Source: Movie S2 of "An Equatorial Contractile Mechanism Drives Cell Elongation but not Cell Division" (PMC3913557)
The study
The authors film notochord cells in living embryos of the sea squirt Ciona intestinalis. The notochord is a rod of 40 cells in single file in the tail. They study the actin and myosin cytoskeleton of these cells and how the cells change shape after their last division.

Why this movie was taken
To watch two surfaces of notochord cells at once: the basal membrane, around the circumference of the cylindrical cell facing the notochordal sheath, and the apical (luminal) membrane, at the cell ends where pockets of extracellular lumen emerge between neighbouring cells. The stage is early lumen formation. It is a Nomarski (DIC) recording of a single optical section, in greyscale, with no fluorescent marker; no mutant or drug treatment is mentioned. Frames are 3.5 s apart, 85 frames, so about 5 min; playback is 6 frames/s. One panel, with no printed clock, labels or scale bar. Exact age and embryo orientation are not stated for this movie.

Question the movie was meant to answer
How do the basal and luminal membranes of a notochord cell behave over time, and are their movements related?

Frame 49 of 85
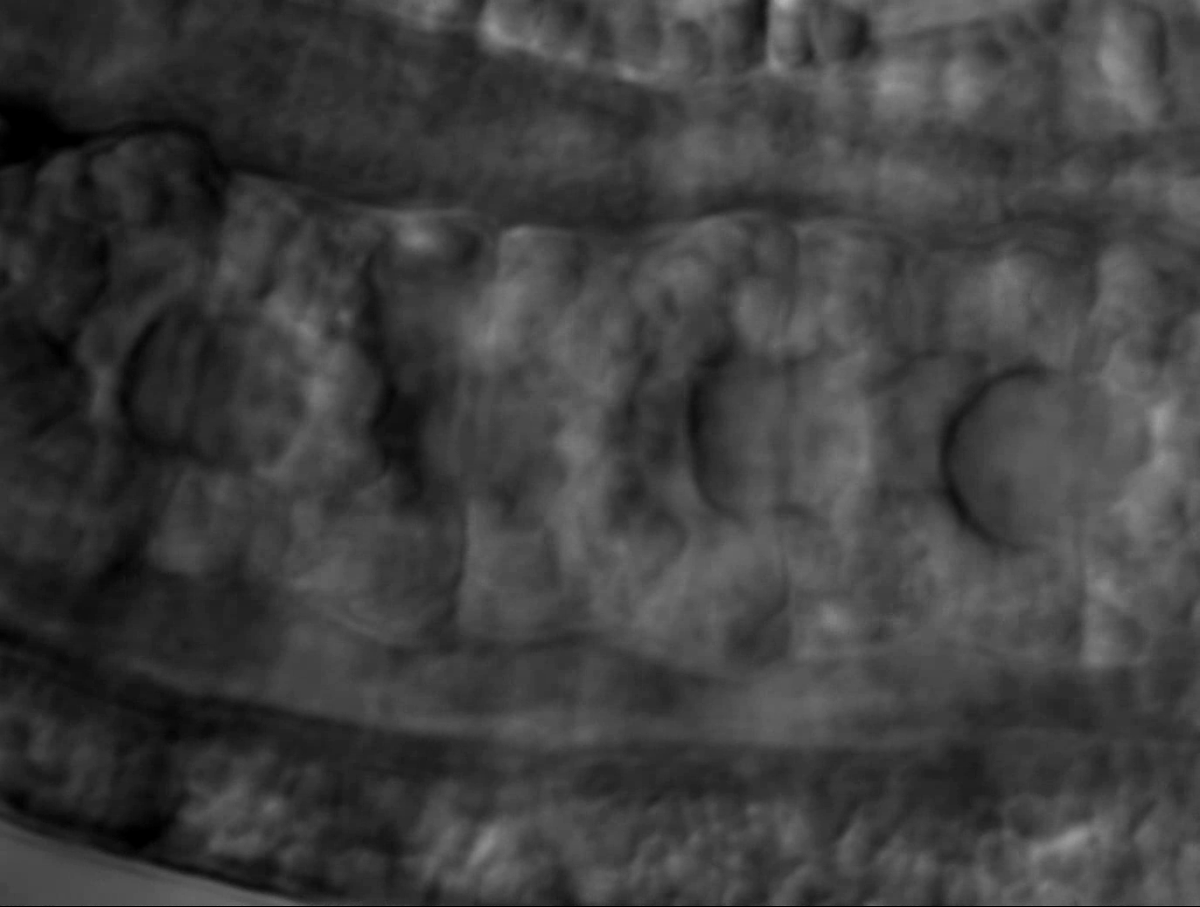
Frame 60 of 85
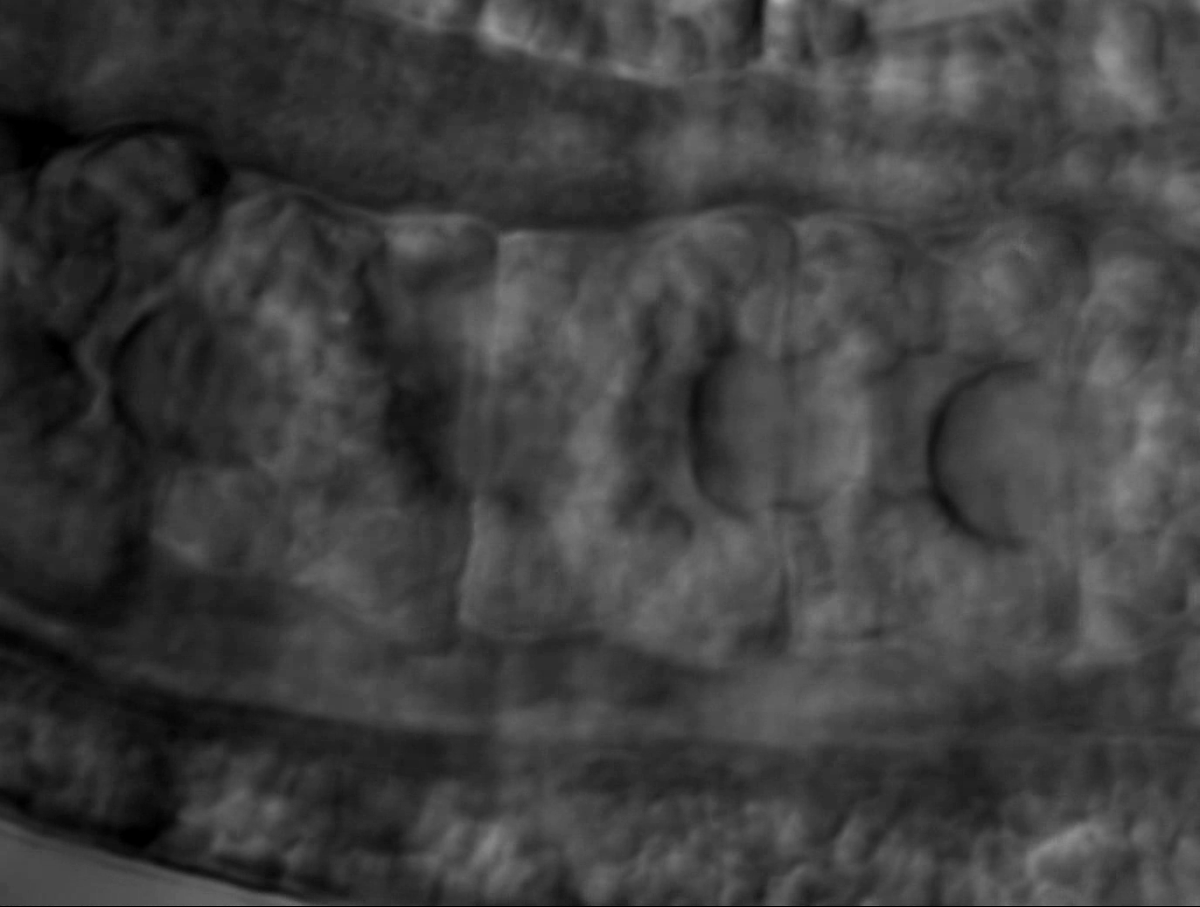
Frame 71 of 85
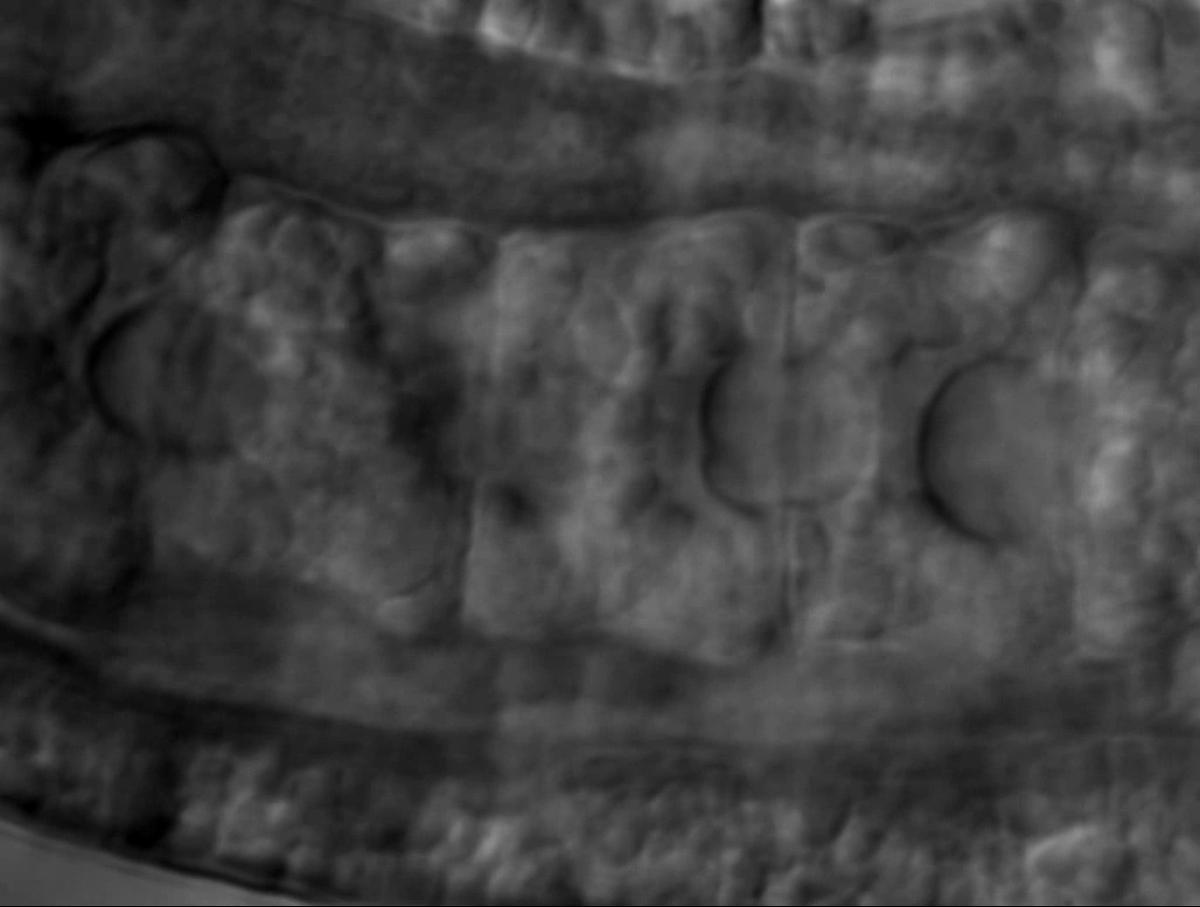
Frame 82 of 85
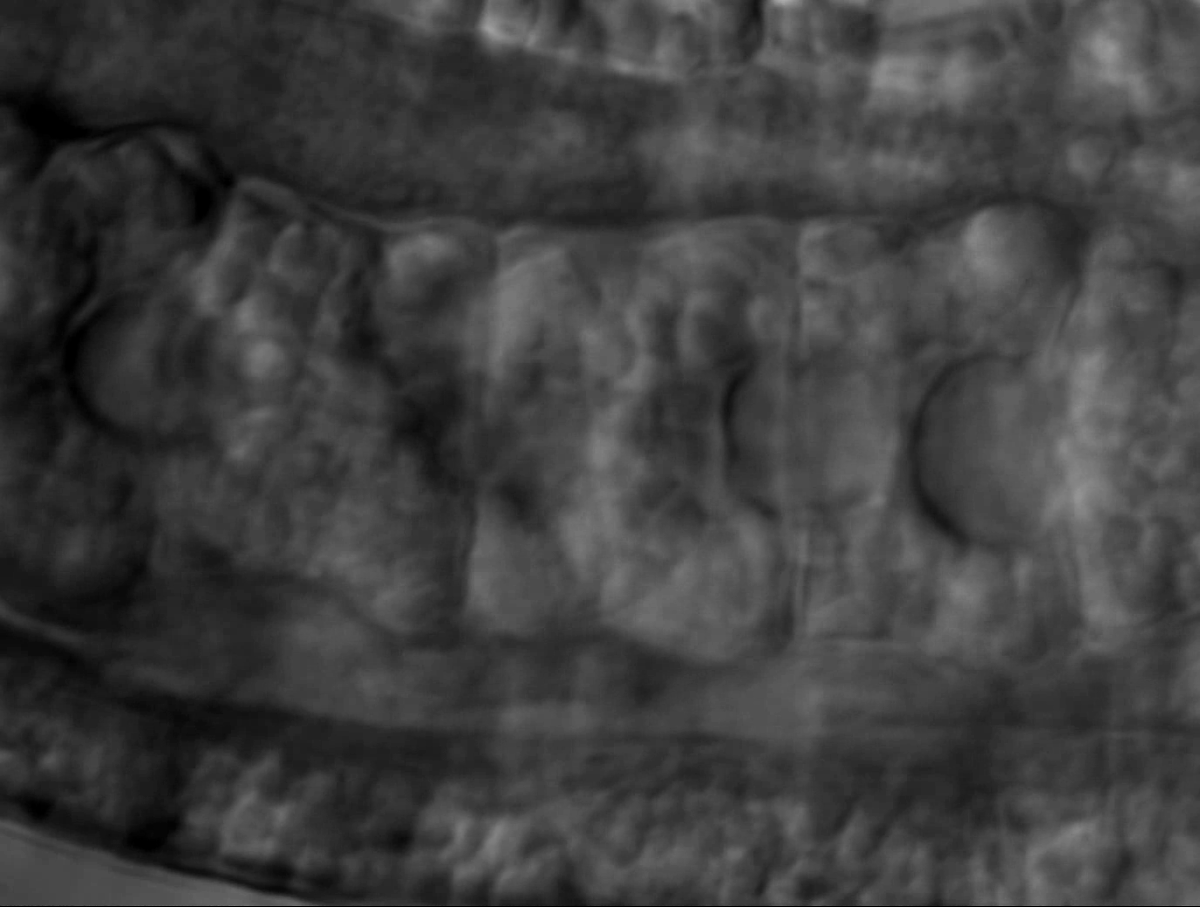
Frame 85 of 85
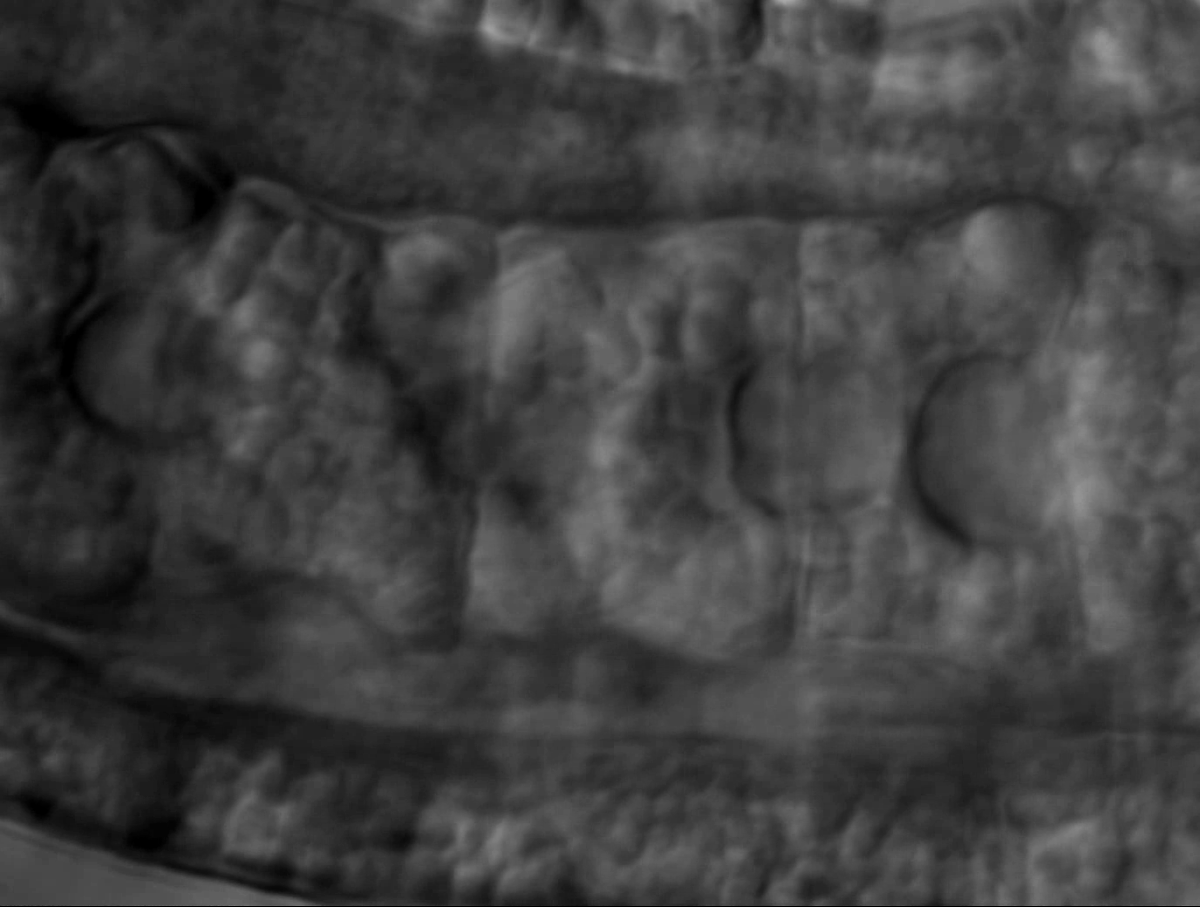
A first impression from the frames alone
Two cells appear to change shape in opposite directions at the same time: one loses its waist and domes basally, the other gains a waist and sinks basally. Frames: the thinning cell narrows at its centre from about frame 53 and rounds up a smooth basal dome. Over the same period the lumen nearest the darker end slides away from the granular cell, whose centre appears to broaden. That cell's basal margin on one side breaks into creased lobes, and on the other it becomes oblique with a smooth gap to the sheath. Established: cytoplasm is nearly incompressible over minutes. Inference: this would be the volume-exchange rule run in reverse in an independent cell, which supports displacement between luminal and basal surfaces better than the middle cell alone. A tilt or focus change near the darker end could mimic it.

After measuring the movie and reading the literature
Two notochord cells reshape in opposite directions
Within the same two minutes, one sea squirt notochord cell is squeezed thin between its two fluid pockets after its outer surface bulges, while a nearby cell thickens in the middle as parts of its outer surface sink.

What could not be tested comes first. This is one optical plane of one embryo for five minutes, without a marker, so volume and cause are out of reach. The one strict test of a volume swap that could be run went against it in the right cell.

The notochord is a single file of cells with fluid pockets opening between them. In the last two minutes two cells do change in opposite directions. The right cell, between the two large lumens, thins at its waist from about 73-88 to 15-26 pixels, while one bleb rises 39 pixels on its upper side. Its lower and upper-left margins show no clear change. The granular cell broadens from 75-88 to 135-176 pixels over most of its waist. Its contents draw about 30 pixels away from the upper sheath, and its lower outline sinks about 18 pixels relative to tissue, with 3 of 18 columns moving the other way.

Focus is stable, and the lumen beside the granular cell moves about five times farther than local tissue. Tilt is unlikely to be the main cause but is not excluded.

Counting all cells in view, the inverse direction appears in 4 of 5: right, granular, middle and the cell beyond the right-hand lumen, of which only one face is visible. The leftmost cell bulges briefly and then returns, so it is ambiguous. Timing is weaker. The middle cell shows a simultaneous relation; the granular cell does so with one of two traces; the right cell does not, because its dome leads its thinning by about 42 seconds and late rates have the wrong sign. Each is a single event.

The cells may also not be independent. The cell beyond the right-hand lumen advances 77 pixels as the right cell thins, and the granular cell's lumen moves as a unit into its neighbour. Of these two pairs only one shows the squeezed cell keeping a bulge.

The source paper already states the rule in both directions, with a delay near 50 seconds, but plots one bleb and one luminal face of the middle cell. Fig 1 adds only a static view. A preprint describes inward basal contraction carrying material toward the lumen, resembling the granular cell. None of three other movies shows a lumen.

Verdict: real, and a further example of known coupling. What remains new is the side-by-side opposite phases and the offset in the right cell. Whether neighbours push one another through lumens is open.

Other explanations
1. Neighbours pushing through near-incompressible lumens (about 45% as contributor; overlaps the main explanation). FOR: the cell beyond the right-hand lumen advances 77 px while the near wall moves 26; the granular cell's lumen moves as a unit; the middle cell's left face also moves right, about 596 to 615 at y400-430 from frame 53 to 85. AGAINST: the right cell's dome starts before most of the squeezing; the squeezed leftmost cell does not keep a bulge. If true, the two cells are not independent tests.

2. Active inward contraction of basal cortex in the granular cell (about 45% as its driver). FOR: its contents draw about 30 px away from the upper sheath with creased lobes, as in PMC13042197. AGAINST: no marker.

3. Tilt, rotation or focus change as main cause (about 10%). FOR: single plane, left-side drift, changing texture. AGAINST: stable sharpness; lumen and contact move differently.

4. Tracking error (under 5% for the waists). All bands agree. Basal traces are noisier: some columns run opposite.

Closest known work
PMC3913557 (source, opened): nearest. Same rule, both directions, same movie. Left as new: waist measured across several cells, opposite phases side by side, and a cell whose dome and thinning are offset.

PMC13042197 (preprint, opened): detached ring sections contract inward and carry basal membrane toward the lumen, about 0.35 per min, and it cites DIC films of basal-to-apical flow. Resembles the granular cell; differs in fluorescent 3D imaging at 16-18 hpf and, in passages read, no opposite phases between neighbours. Its blebs follow detachment when ERM or matrix is disrupted.

PMC11341064 (opened in passages): lumen expansion in this notochord, no matching event there.

PMC9944300 (abstract only, not opened): inverse bleb model in other cells.

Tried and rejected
- Strict simultaneous volume swap in the right cell: against (r = -0.25, late +0.47).
- Doming of the whole right-cell surface: against; only one local bleb.
- Leftmost cell as support: ambiguous, not used.
- Zero-lag rate of the right cell's luminal wall position against granular waist gave r = -0.77 between cells, but both are slow single trends and shared lumen pushing could produce it.
- Replaced: first drift tracker (software error), a pinned lumen trace, a jumping dome trace.
- The DIC-flow paper cited by the preprint was not found.

